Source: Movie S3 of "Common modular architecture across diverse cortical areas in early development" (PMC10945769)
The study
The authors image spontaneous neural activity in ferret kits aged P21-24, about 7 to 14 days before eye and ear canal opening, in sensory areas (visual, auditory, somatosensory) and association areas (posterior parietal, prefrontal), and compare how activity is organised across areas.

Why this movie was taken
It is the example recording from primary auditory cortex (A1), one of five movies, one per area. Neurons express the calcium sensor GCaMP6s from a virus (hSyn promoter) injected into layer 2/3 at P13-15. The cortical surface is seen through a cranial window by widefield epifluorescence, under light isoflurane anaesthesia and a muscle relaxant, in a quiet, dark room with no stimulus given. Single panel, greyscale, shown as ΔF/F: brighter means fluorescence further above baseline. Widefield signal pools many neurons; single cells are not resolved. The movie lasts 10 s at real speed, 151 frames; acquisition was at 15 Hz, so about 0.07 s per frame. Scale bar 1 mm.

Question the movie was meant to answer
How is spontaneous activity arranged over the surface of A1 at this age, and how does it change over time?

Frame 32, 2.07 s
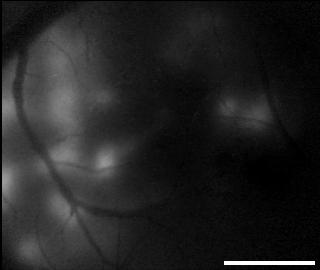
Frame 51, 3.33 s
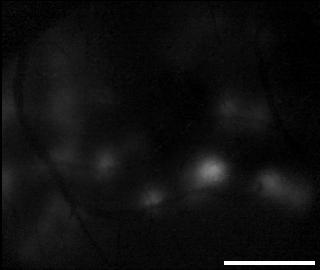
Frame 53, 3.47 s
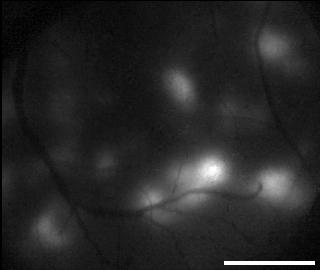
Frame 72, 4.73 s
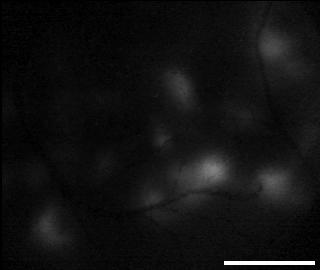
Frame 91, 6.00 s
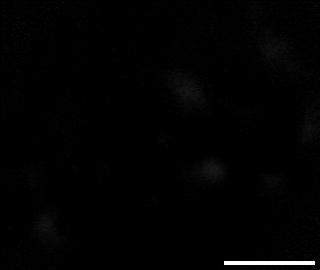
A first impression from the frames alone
After a strong burst, the next firing often appears 0.1-0.3 mm to the side, not in the same core. Seen in frames: patches light up on either side of the first event's strong domain (0.93-1.20 s and 1.80-2.00 s). The nearest remote domain's renewed firing at 5.67-5.73 s is on one flank, moving its centre by roughly 0.1 mm. The fourth event's compact domain and bowed band lie beside third-event domains rather than on them, and the hooked group at 10.00 s lies beside the old middle domain. In contrast, the weakly active bowed band re-fires in nearly the same place. Inference: strong firing may leave a core depressed or adapted for seconds while its rim stays excitable, so domains shift after strong bursts and repeat after weak ones. Slow residual signal in the core could also hide weak re-firing there.

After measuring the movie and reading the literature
Sideways re-firing is real; core fatigue is unsupported
In a movie of developing ferret auditory cortex, 6 of 8 checked patches lit up again 0.1-0.3 mm beside an earlier burst, but across five movies (168 pairs) the sideways step was no larger after strong bursts than after weak ones, so a consistently worn-out core is not supported, although a weak effect cannot be excluded.

The question is whether a patch of developing auditory cortex that has just fired hard is left depressed at its centre, pushing the next burst to its rim. The cellular mechanism could not be tested, and the A1 movie alone is too short to decide (20 pairs).

The sideways events are mostly there. Of 8 sites re-measured in A1, 6 re-fired 0.1-0.3 mm away. At the upper right the new patch lies 0.18 mm from the old centre, which had almost gone dark, so this is not leftover glow. But the list is selective. The strongest core and the lower-left core re-fired within 0.08 mm, the old core brightened too at 6 of 8 sites, and the weak band offered as a stable contrast wanders on its left.

The idea predicts bigger shifts after stronger firing. I deconvolved all five movies and paired each local firing with the next nearby one. Strength did not predict displacement: 168 pairs, rho -0.11, interval -0.27 to 0.04. Synthetic movies built on the real, crowded event lists gave about +0.4 when every pair followed the rule and +0.08 to +0.16 when half did, both outside that interval. When a quarter did, values of -0.08 to +0.02 fell inside it. So a consistent effect is contradicted and a weak one is not.

Other counts are mixed. Strong events were next followed by firing on the flank in 47 of 85 cases and in the same core in 13; PFC had no same-core case in 13 and PPC one in 17, while V1 had 9 in 36. This alone looks like avoidance, but flank distances are also common when event times are shuffled, and weak events behave alike: at 2-5 s, same-core firing followed 9 of 39 strong and 10 of 40 weak events. Below 2 s it followed 2 of 40 and 7 of 40 (p 0.15), reversing without spatial filtering. No ring appeared in map cross-correlations.

The simplest account, inferred rather than shown, is that successive events use different modules. The source paper says patterns vary, and Fig. S7 shows neighbouring cell groups taking part in different events within one small field; nearby points can belong to different networks. Immature ferret cortex produces varied patterns even to uniform stimulation. A refractory-centre rule is already published as a retinal-wave model. What remains new is a modest negative result, not a phenomenon.

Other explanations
1. Depressed or adapted core with excitable rim (the reader's inference). For: 6 of 8 A1 sites shift 0.1-0.3 mm; at 2 of 8 the core is silent; few same-core repeats in PFC (0/13) and PPC (1/17). Against: no dependence on strength in 168 pairs; a rule obeyed by half or more of pairs lies outside the interval; no ring; 6 of 8 A1 cores also rise; 2-5 s counts equal. About 12% as a weak or brief effect; a consistent one about 3%.
2. Residual-signal/display artefact as the whole explanation. For: the remote domain's centroid shift mixes old and new signal; a raw-rise criterion misses weak re-firing in bright cores. Against: at the mid domain and band end the core was dark (0-1 grey levels) beforehand, and at the upper right only 8, yet the flank was clearly brighter. About 10%; likely contributes at short lags.
3. Tissue or image movement. Against: the strong-core peak stays at (169-172,206-214) through frames 52-97 while other peaks shift in different directions. About 3%.

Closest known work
PMC12160389 (opened, keyword passages): ferret V1 before eye opening; active modules shift within events of a few hundred ms and recur as motifs. Nearest in this tissue. Differs: within-event timing and V1 only; the passages read do not relate displacement to earlier strength.
PMC2098868 (opened, keyword passages): nearest for the idea. A retinal-wave model in which cells at a wave's centre become more refractory, so later waves invade its border more readily. Differs: retina, model, longer times.
PMC11109213 (opened, keyword passages): uniform stimulation of immature ferret cortex evokes different modular patterns trial to trial, attributed to noise amplified by local excitation/lateral inhibition.
PMC11795307 (opened, keyword passages): same areas over development, peak-frame analysis; no event-to-event shift in passages read.
PMC4256014 (abstract only): retinal wave boundaries shift through slow after-hyperpolarisation.
Left as new: only a negative count (no strength dependence in 168 pairs from five 10 s movies), not a new phenomenon.

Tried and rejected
Frame-difference maps: biased against decaying cores. One-tau deconvolution: short tau or release from saturation gives false core firing (e.g. A1 frame 60), biasing toward zero displacement, so tau 9/12/16 were compared and a raw-rise criterion added, which has the opposite bias. The tau 9 value in the opposite direction (rho -0.21, p 0.004) is treated as that bias. Crowded synthetic with no rule also gave -0.14, so a slightly negative rho is the method's baseline. Map cross-correlation uses only 4-7 events per movie and could exclude only an obvious ring. Well-separated synthetic sites were too easy a control, so crowded ones were added; these assume one tau and Gaussian patches and used 2-3 seeds. Pairs within a movie are not independent and p values are uncorrected.

